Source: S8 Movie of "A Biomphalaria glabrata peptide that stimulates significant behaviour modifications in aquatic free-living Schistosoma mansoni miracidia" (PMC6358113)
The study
The authors fractionate water conditioned by the freshwater snail B. glabrata, an intermediate host of S. mansoni, identify peptides in it by mass spectrometry, and test synthetic versions on the swimming of miracidia, the free-living aquatic larvae of the parasite.

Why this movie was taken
It is part of a dilution series of one synthetic 13-residue peptide, P12. About 30 miracidia (Puerto Rican strain, about 2 h after hatching) swim in spring water in a Petri dish; 2 µl of test solution, here 74.2 nM (100-fold below the 7.42 µM solution also filmed), is added at the centre. Inverted light microscope, no fluorescent marker, single panel. Recorded at 25 frames per second, with 1 min recordings before and after addition; the caption says after addition and playback at 4x. No clock or scale bar is visible in the frames supplied; the stated camera field is 2.500 × 1.875 mm. The dark shape at the top edge is probably the pipette tip shadow, as labelled in a paper figure; this is not stated for this movie.

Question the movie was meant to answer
How, if at all, do the miracidia's speed, turning, paths and number in view change after P12 is added at this concentration?

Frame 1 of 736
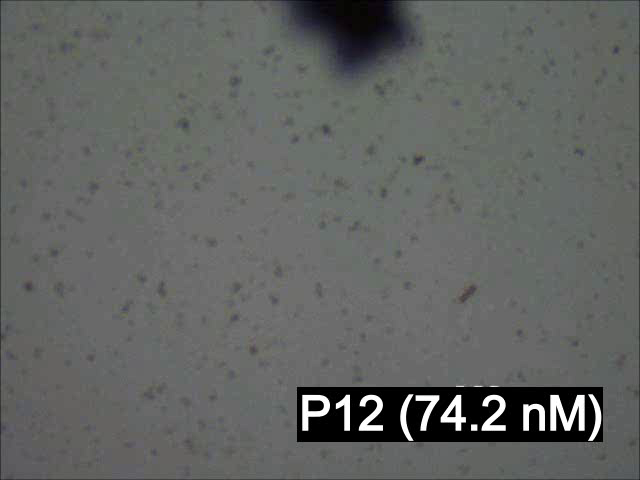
The system is a host-seeking larva and a possible chemical cue from its host. A *Schistosoma mansoni* miracidium does not feed. It lives for hours on stored glycogen and swims by beating the cilia on its epidermal plates, while sensory endings, many around the anterior papilla, feed a small nervous system that can alter ciliary beat and bend the body by muscle. In other work, freshly hatched miracidia in spring water cruise at about 2.2–2.4 mm/s [PMC3040701], and snail-conditioned water slows them and makes their paths more tortuous, whereas plain water does not [PMC9652980]. The experiment asks whether P12 alone triggers any of this at 74.2 nM. The 2 µl drop dilutes as it spreads, so larvae probably meet less than that, in an uneven and fading gradient.

At the start, the field holds one clear candidate larva, a slender body roughly 120 µm long by the stated field width, lying well away from the fixed dark shape, which is probably a mark on the dish rather than a pipette tip. The many small rounded specks are probably debris. With about 30 larvae in a whole dish, one in view is unsurprising and says nothing yet about attraction or repulsion. A single frame cannot show speed or turning, so its swimming state remains open.

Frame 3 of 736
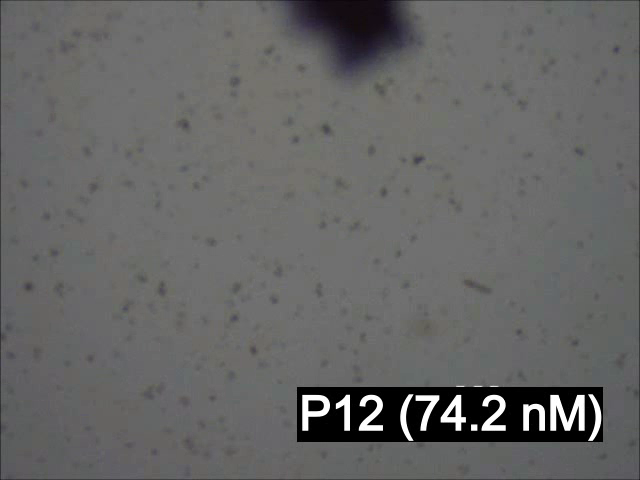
The miracidium is alive and turning sharply: its body axis swings by at least about 60° while its centre ends up less than half a body length away. Frame timing is uncertain, but two frames probably span about 0.3 s. In other work, miracidia cruise at around 2 mm/s and would cover several body lengths in that time, so this larva is either pivoting slowly or looping tightly and ending near its start. Muscular bending combined with uneven ciliary thrust on its two sides could produce such a turn, but neither is resolved here. Its outline now looks slightly longer, about 0.14 mm, which fits less foreshortening by tilt, though muscular extension is also possible. The front end cannot be identified, so neither can its direction relative to the dark mark.

A faint, diffuse patch nearby is probably a second larva out of focus. Miracidia also turn spontaneously, so one turn does not establish a P12 response.

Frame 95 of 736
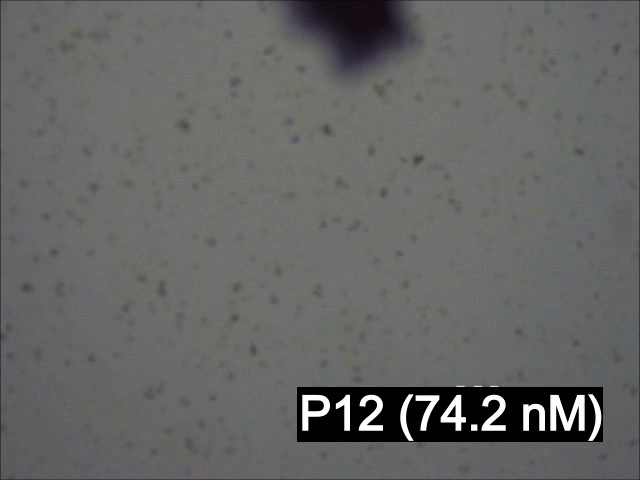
Miracidia are passing straight through this patch of water at cruising speed rather than settling in it. The turning larva swims out of view by about frame 9, averaging 1.0–1.3 mm/s if it is one animal. Others then cross in runs that can be followed: one covers most of the field diagonally between frames 33 and 37 at 1.9 mm/s with its body along its path, and others cross at 1.7–2.2 mm/s. Across all linkable sightings the typical speed is about 1.8 mm/s at 4x playback, close to the 2.2–2.4 mm/s known for fresh miracidia [PMC3040701], which supports that time scale. Direction usually changes by only about 30° between sightings, as even ciliary thrust would give.

Zero to three larvae are in view at once, fewer than one on average, and none is evident between about frames 71 and 89. Many are pale and soft-edged, so cilia probably carry them above or below focus, which lowers the count. The specks stay put throughout, supporting their identification as debris. Nothing shows larvae gathering near the dark mark. This gives a usable picture of their swimming here: sparse, fast and mostly straight.

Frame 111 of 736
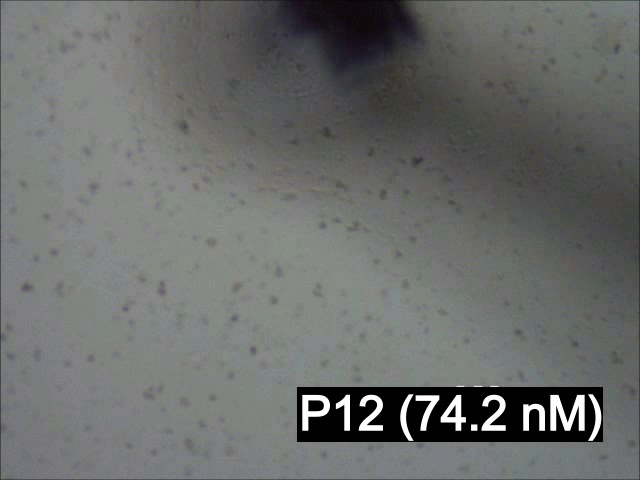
The larvae's surroundings are being disturbed from outside here, and no miracidial response can be read. A broad, blurred shadow with a rounded end sweeps in from the side between frames 103 and 108, reaches the area beside the fixed dark mark, then shifts by frame 111. It is far too large for a larva, and is most likely a pipette held above the focal plane, perhaps positioned to deliver the 2 µl drop, although no release of liquid is visible.

The turn and the passing larvae seen before it therefore show baseline behaviour before P12, although the caption says only "after addition". The pipette arrives separately from the dark shape, which supports that shape being a mark on the dish.

No larva is clearly in view just before the shadow arrives, and the faint edge patch has gone, so the empty field cannot be blamed on P12. The specks hold their places, so the liquid near the dish floor is not yet moving. Any peptide released now would still be spreading unevenly, and delivery could itself push or startle larvae.

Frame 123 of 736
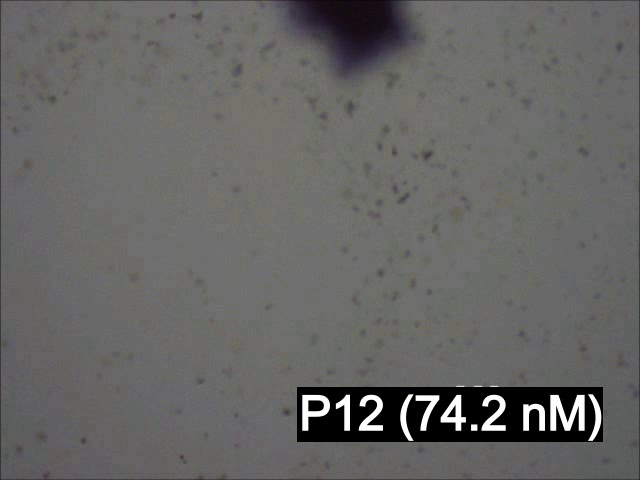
The test drop very probably reaches the water in this interval, so the P12 exposure starts here. The pipette comes down toward focus, showing a rounded end with a bright centre, and the specks keep their places until frame 119. By frame 121 it is gone, and specks have been swept from a patch at least 1 mm across that extends past the edge of view, many now lying on its far side. Specks at the far edge barely move, which argues for a local push of liquid rather than a shifted dish. The specks therefore reveal the flow, and the larvae seen earlier were at baseline.

Most of the displacement is over by frame 121, with only small shifts afterwards. This flow probably does the early spreading of the peptide, since diffusion would carry a 13-residue peptide only a fraction of a millimetre in a minute. Exposure is therefore likely patchy, with steep edges.

No miracidium is clearly identifiable at frame 123, so any response remains unmeasured, and larvae nearby could have been swept out as passively as the specks.

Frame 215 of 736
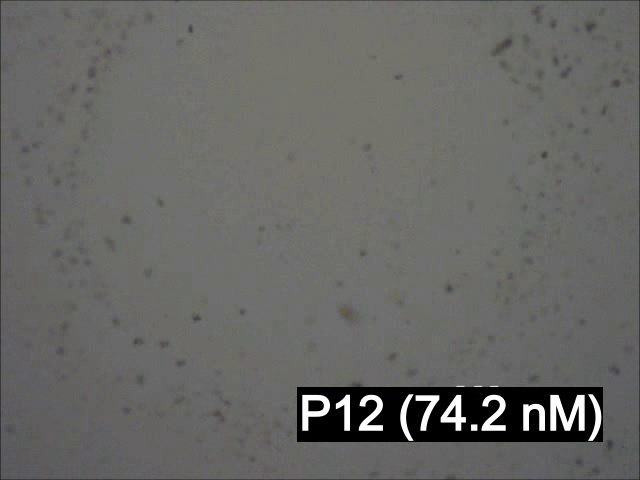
Miracidia that enter the dosed water now slow and loop instead of crossing it. By frame 125, about 0.6 s after the drop at 4x playback, larvae reappear, and within seconds several circle around the cleared patch and its rim: about three are in view on average, and six or seven around frames 171–179, against fewer than one before delivery. Linked sightings advance typically at about 1 mm/s, roughly half the baseline cruise, and headings change by up to 100° from one to the next. One near the patch doubles back repeatedly between about frames 185 and 199 without leaving it. Many bodies are hooked, as muscular bending in a turn would produce. Slow, turning paths keep larvae inside the area, so they can raise the count without any directed approach.

This is the pattern snail-conditioned water causes in other work [PMC9652980], so a response to P12 is likely here. Identities are least certain when larvae crowd, and drop-driven flow or touch remains a competing cause, although the specks are almost still by now and plain-water drops had no such effect in that study.

The view is shifted twice, apparently to centre the cleared patch, which is about 1.5–1.7 mm wide. The dark mark moves with the specks.

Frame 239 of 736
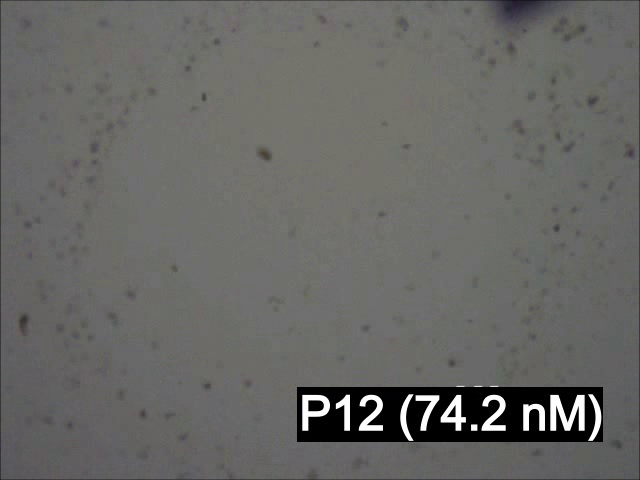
Miracidia are still slowed and turning in the likely P12 zone. Two larvae can be followed between frames 217 and 227 with the view almost still. One curves across the patch and out past its rim at a steady 0.7–1.0 mm/s, about half the baseline cruise even on its straighter stretch, so it probably beats its cilia less effectively and is not only turning. The other loops inside the patch at 0.5–1.3 mm/s, changing heading sharply by frame 225. Two or three larvae are in view at nearly every moment, against fewer than one before delivery, which strengthens the case that larvae are being retained here.

The specks hold the same ring pattern as the view shifts, so bulk flow has stopped near the dish floor and the larvae's own cilia are moving them. They have not settled: they point in different directions and appear both inside the cleared patch and across its rim, so its edge is no barrier.

Some look short, and both in the last view do. Tilt or muscular contraction could shorten them. Attraction to the lamp, reported for miracidia in other work, could also gather them, but would not by itself explain slower swimming.

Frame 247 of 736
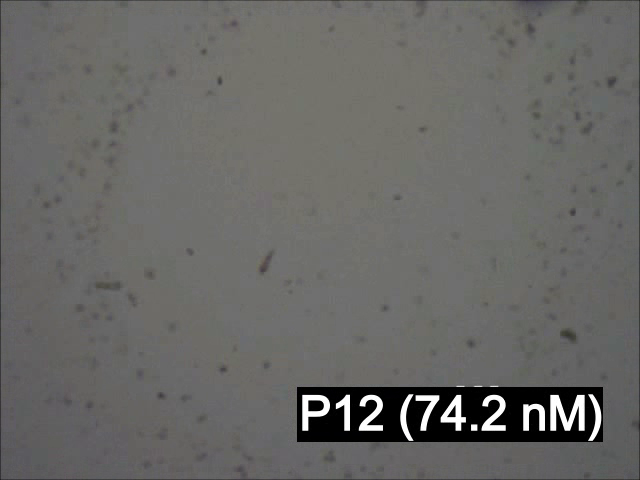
The miracidia are still swimming through and around the likely P12 zone, and they are not confined to it. With the view moved by roughly 0.8 mm toward the dark mark and then back, no sharp larva is seen at first, then one beside the specks outside the cleared patch, then about three on both sides of its rim. The count therefore depends partly on where the operator looks, so it must be judged together with how the larvae swim.

In the last view one larva lies within the patch and two near opposite edges, all at different angles. The inner one tapers; miracidia are broader in front, so it probably heads away from the dark mark. Another looks short and bent, perhaps turning.

The view jumps too far between these moments to link sightings, so this interval adds no speed or turning measurement to the slow looping seen just before. Larvae are probably also swimming in and out of focus. Seen whole, the dark shape is an isolated blot, as a mark on the dish would be.

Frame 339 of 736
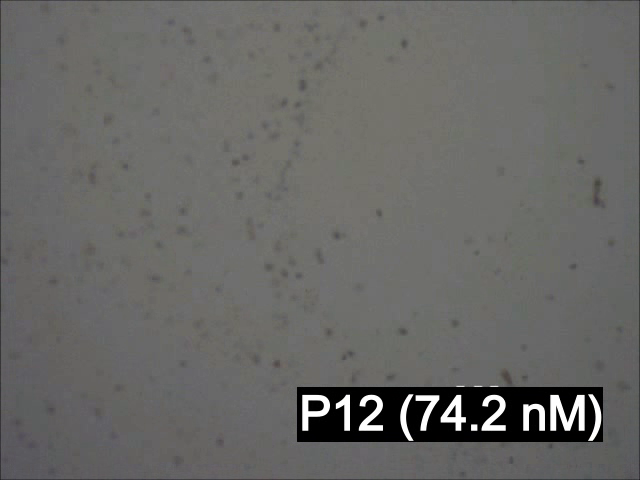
Miracidia now gather in the water around the likely P12 zone and stay there by slow, looping swimming. About four to five are in view through frames 257–273, and about four through frames 307–339, with the patch or its rim in view. One near the dark mark's side of the rim is nearly stationary from frames 263 to 273, advancing only 0.2–0.4 mm/s while its bent body changes angle. Others step irregularly from under 0.5 to about 2 mm/s, typically near 1 mm/s, and reverse or swing by 80–90° between sightings. Hooked bodies, notably at frames 261–277, fit active turning by muscular bending.

When the view moves away at frames 281–305, two or fewer larvae are in view, and those at 297 and 301 look straight. The gathering therefore seems local but wider than the patch, as a spreading cue might produce, although lamp light or chance encounters could contribute. When larvae crowd, some links may join different animals, so the median speeds are less secure than the nearly stationary larva.

Some larvae remain blurred, probably swimming above or below focus, and the latest view holds about two.

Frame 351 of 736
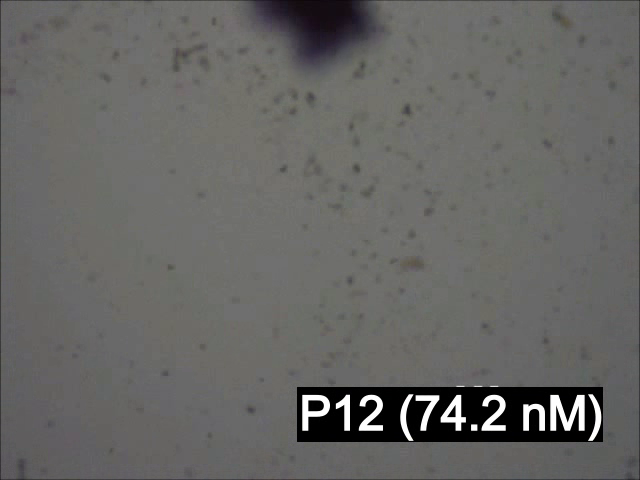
The miracidia are gathering more densely than a moment before: about five are in view from frames 343 to 349, inside the cleared patch, on its rim and beside the dark mark. The two seen at frame 339 therefore did not mark dispersal. That many of roughly 30 larvae strengthens the case for retention or attraction, although lamp light or a chance cluster still fits.

The larvae also remain slower than at baseline. Sightings from frame 347 onward, linked against the specks, advance mostly at about 0.6–1.4 mm/s at 4x playback, compared with about 1.8 mm/s for larvae crossing before the drop. At least one larva swings its body axis by tens of degrees, and one at frame 343 is hooked, consistent with muscular bending during turns. Slower progress with turning keeps larvae near a cue without any need to steer toward it. Part of the lower speed is geometry, since looping or vertical swimming shortens net displacement, and nearest bodies may not always be the same animal.

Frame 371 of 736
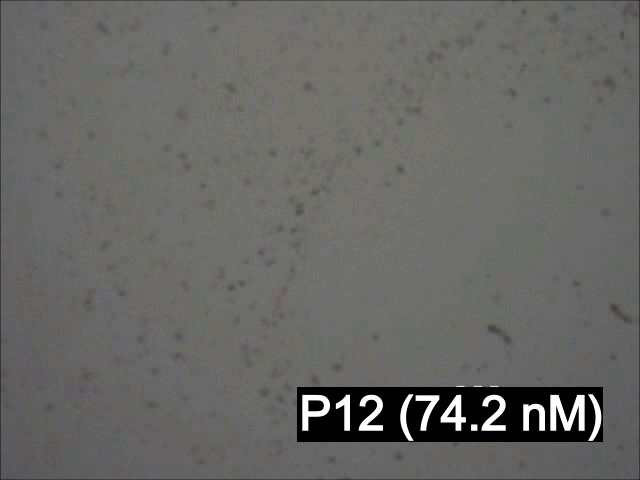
The miracidia are still swimming and turning around the cleared patch, but the count of about five has not held. About three are in view at frames 353–359 and three sharp ones again at 363, then at most one or two from 365 to 371. The view crosses the patch meanwhile, so the fall may reflect where the operator looks rather than dispersal. At 363 two lie outside the rim among or beyond the specks, while in the last two views both clear larvae lie on the patch side, so they cross the rim freely.

If nearest bodies are the same animals, larvae advance at about 0.6–1.8 mm/s between frames 357 and 363, from clearly slowed to near the baseline cruise. Two advance about 0.3–0.4 mm relative to the specks from frame 368 to 371, roughly 0.7–0.8 mm/s. One of these swings its axis by close to 90° and both end curved, as muscular bending during turns would give. Larvae here therefore vary in speed and keep turning, which suits uneven exposure to P12, but the peptide itself cannot be seen.

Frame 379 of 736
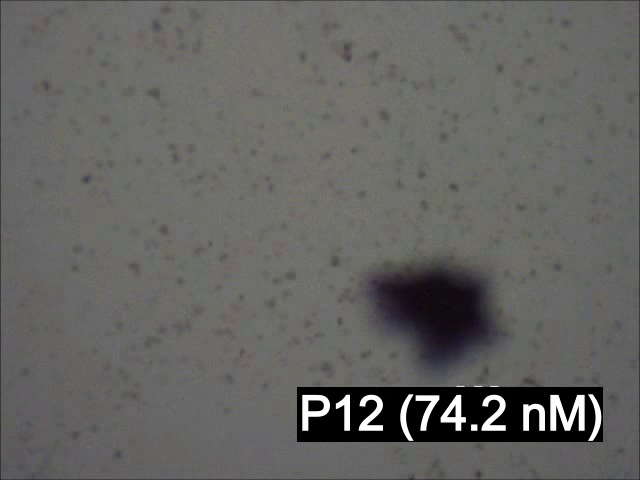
The miracidia seen here keep to the cleared patch and its rim, while the water beyond the dark mark appears empty as the view moves there. At frame 372 one larva lies at the rim and a shorter, slightly bent one inside the patch. They may not be the pair from frame 371, because the view jumped between those frames. By frame 375 one larva and a second candidate lie near the edge of view on the patch side. Both are gone by the next views although these have barely moved; leaving needs only about 0.1 mm of travel, well within the speeds of even the slowed larvae.

At frame 379 most of the view is speck-covered water outside the patch, with no clear larva. This modestly supports local clustering around the probable P12 zone, and the fall to zero should not be read as dispersal. One brief look cannot separate P12 retention from chance or lamp light, and larvae out of focus would be missed.

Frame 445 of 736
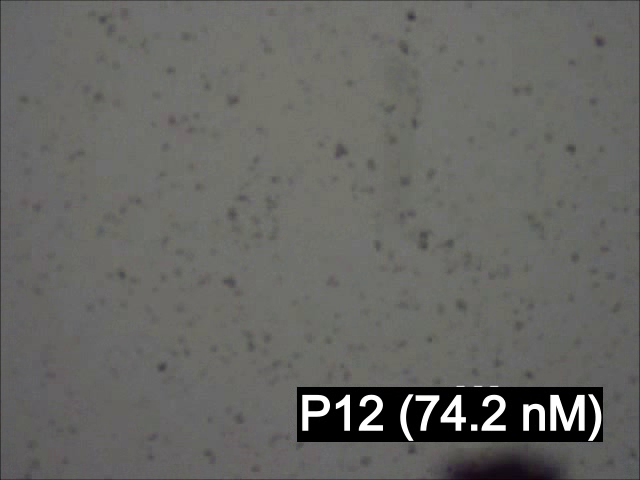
The miracidia are not confined to the likely P12 zone: the view travels well beyond the dark mark, and larvae are swimming there too. At frames 389–391 three sharp, slender larvae, about 0.12 mm long, lie near a curved, scalloped boundary, probably the edge of the water, since related assays hold the larvae in a 200 µl volume [PMC9652980]. Two or three remain beside it at 395–399 and one at 401, where the regular crescents are the same scalloped edge. Water beyond the mark is therefore not generally empty, so the case for clustering around P12 is weaker. Larvae may also gather at edges or toward light.

Turning is not confined to the patch either. One larva at 391 is hooked, and one or two near the edge of view at 405–413 appear to reverse direction, stepping mostly at about 1–2 mm/s if links are right. Either P12 has spread this far, or a boundary makes larvae turn as well. All have left by about 419 although the specks barely move, so they were actively swimming. No clear larva appears from about 423 to 445 as the view returns to the mark's far side.

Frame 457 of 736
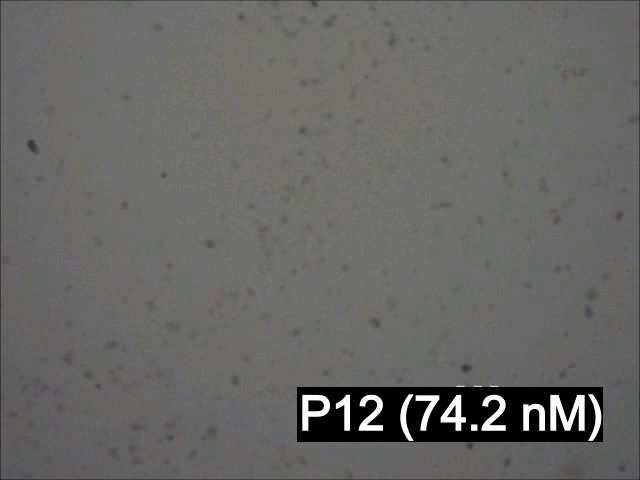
At least one miracidium is still swimming at full cruising speed close to the likely P12 zone, so exposed larvae are not uniformly slowed. No clear larva lies around the dark mark at frames 447–449. As the view moves off it, apparently toward the cleared patch, two slender larvae appear at 451 and one at 453. Measured against the specks, that last larva advances about 0.6 mm by 455, near 2 mm/s at 4x playback if it is one animal. Its body stays straight and points roughly along its path, as even ciliary thrust would give.

If it was also the nearer of the pair at 451, it first swung its axis by close to 90° while averaging about 1.2 mm/s, so it turned and then sped away. The final run matches the baseline cruise, so the slowing seen in the patch is not a fixed loss of motility; it could end when a larva leaves the peptide, or fade with time. At 457, in a displaced view, one short dark body could be a foreshortened larva or debris.

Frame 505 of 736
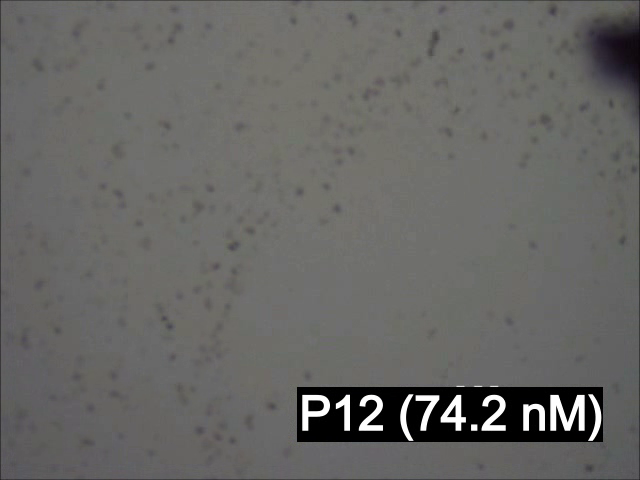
The miracidia pass through the likely P12 zone with rapid turnover, swimming faster and straighter than in the first half-minute after the drop. From frame 481 to 505 the view is nearly still, about 3.8 s at 4x playback, and the count falls from three or four to one or two, so the larvae's own swimming, probably including in and out of focus, changes it rather than the operator. Several can be followed. One runs from the rim into the patch and across it at about 1.4–1.7 mm/s, another arcs along the far side at 0.7–1.6 mm/s, and headings typically change by about 50° between sightings. That lies between the straight 1.8 mm/s cruise at baseline and the looping at about 1 mm/s soon after delivery. Dilution of P12 or sensory adaptation could explain a partial recovery, but which is not shown.

The larvae at 481 lie across the patch's rim at different angles, so they show no shared heading. Three candidates around the patch at 465, one blurred, and none in the displaced view at 473 fit mild local clustering, but single moments are weak evidence. The short dark body at 457 was probably a larva: neighbouring specks reappear at 473 without it.

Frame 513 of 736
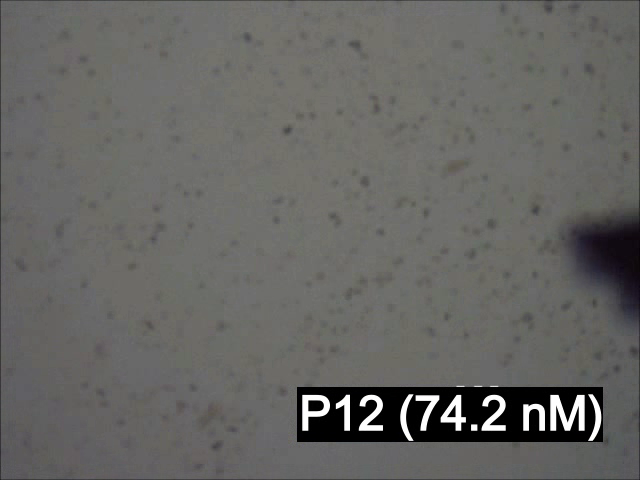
The miracidia are still swimming and turning around the dark mark, but at most one is clear at a time. The slender larva at frame 505 is gone from its place among the specks by 508, where a similar one lies about 0.6 mm away, just past the mark. If they are the same animal, it averaged about 1.3 mm/s at 4x playback and swung its axis by close to 90°, so a large turn did not require slow swimming. Uneven ciliary thrust or body bending could produce this, but neither is resolved.

That larva has left its spot by 512, now well inside the view, so it moved on. A faint body of larval size lies nearby at 512 and barely shifts by 513. It could be a larva above or below focus that has paused, but a compression remnant is also possible, so I would not call it slowing. The view has moved mostly off the cleared patch, so this low count says little about retention by P12.

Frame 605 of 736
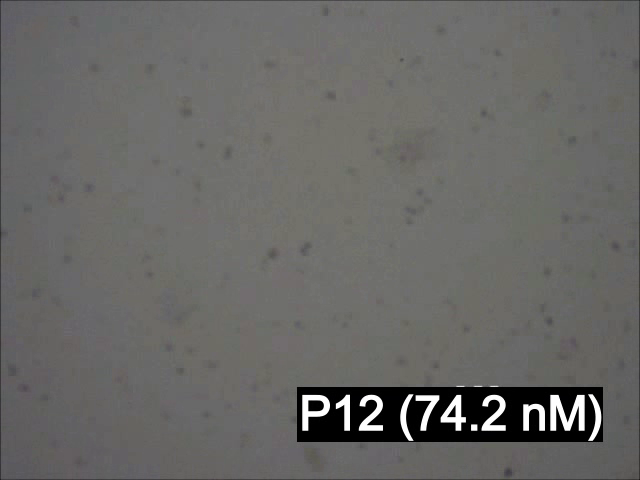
The miracidia are again concentrated around the likely P12 zone, and also appear far from it at the probable water edge. About four or five are in view through frames 519–533, roughly 65 s after the drop at 4x playback, some inside the cleared patch and several at or beyond its rim. They point in different directions and some are bent, so they share no heading. Two to four remain around the patch at 545–555, where sightings typically advance at about 1.1 mm/s and turn by about 60°, so some larvae are still slower than at baseline.

As the view moves into sparsely speckled water, only faint or blurred candidates appear at 559–563, one of them running at about 2 mm/s. Then one sharp larva is in view at 575 and three at 579, all slender and mostly straight, beside a smooth curved boundary. None is clear at 585–589, and three blurred bodies appear at 595. Clustering is therefore not exclusive to the patch: larvae also collect near the water's edge, as a boundary, light or spread peptide might cause.

Similar pale, larva-sized bodies at several moments make the faint one at 513 more likely a real larva than a compression remnant.

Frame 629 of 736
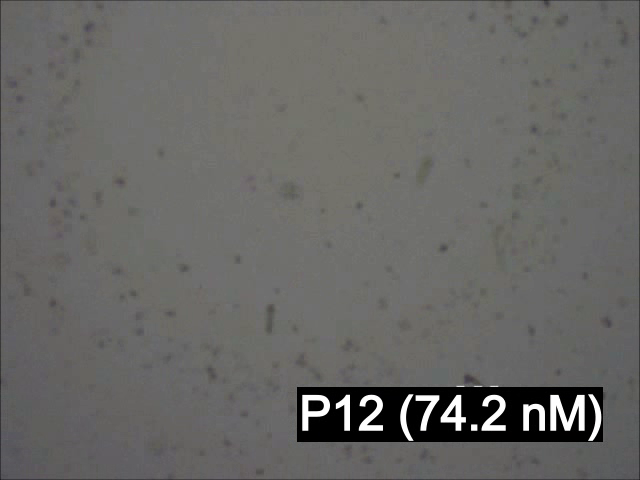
The miracidia are still swimming in the likely P12 zone while the water crossed on the way back to it shows none clearly, which modestly fits local clustering there. No clear larva appears in the sampled views from frame 605 to 625, including the one around the dark mark. When the cleared patch fills the view at 629, one slender larva about 0.12 mm long lies near its rim and a softer one inside, at different angles. A long, faint streak by the opposite rim is probably debris.

This sweep took about 3.8 s at 4x playback, so a change in the whole population is less likely than uneven distribution, but each area was glimpsed only briefly. The softer body probably lies at another depth, so larvae out of focus could have been missed elsewhere.

The patch keeps its width of roughly 1.5–1.7 mm, but it records the old push of liquid, not where P12 is now. One view of these larvae gives no speed or turning rate, and the larvae found near the water's edge shortly before argue against exclusive retention.

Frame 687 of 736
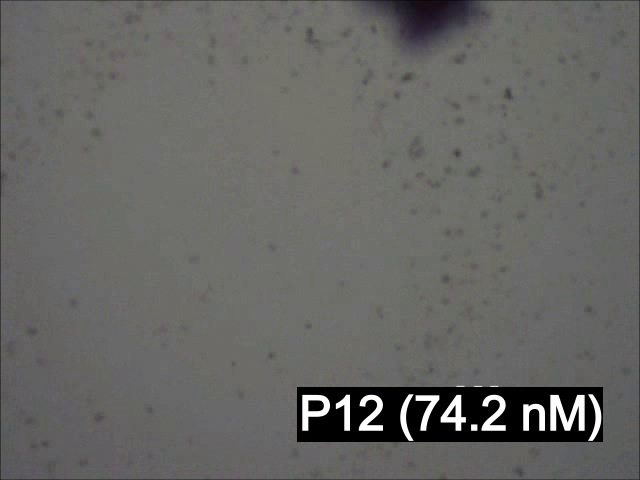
The miracidia keep passing through the likely P12 zone, now closer to their baseline swimming. From frames 639 to 669 the view is almost still, about 5 s at 4x playback, and one to three larvae are in view throughout. One crosses from the far rim through the patch between 649 and 661 at 1.1–1.7 mm/s; another arcs around the near rim between 655 and 667 at 0.7–1.6 mm/s. Typical speed is about 1.4 mm/s with heading changes near 45°, faster and straighter than soon after the drop but still below the 1.8 mm/s baseline. Tight looping is rarer, although one larva doubles back near the rim at 641–651.

Fewer larvae gather here than at the earlier peaks, but the patch is not deserted: two are in view at 675, a short body lies near the edge at 677, and one or two appear at 681–685. The short dark body at 657 was probably a larva tilted steeply, since the same animal looks slender again by 659, consistent with swimming up and down.

The sparse view at 687 includes only part of the patch, so it shows neither dispersal nor avoidance.

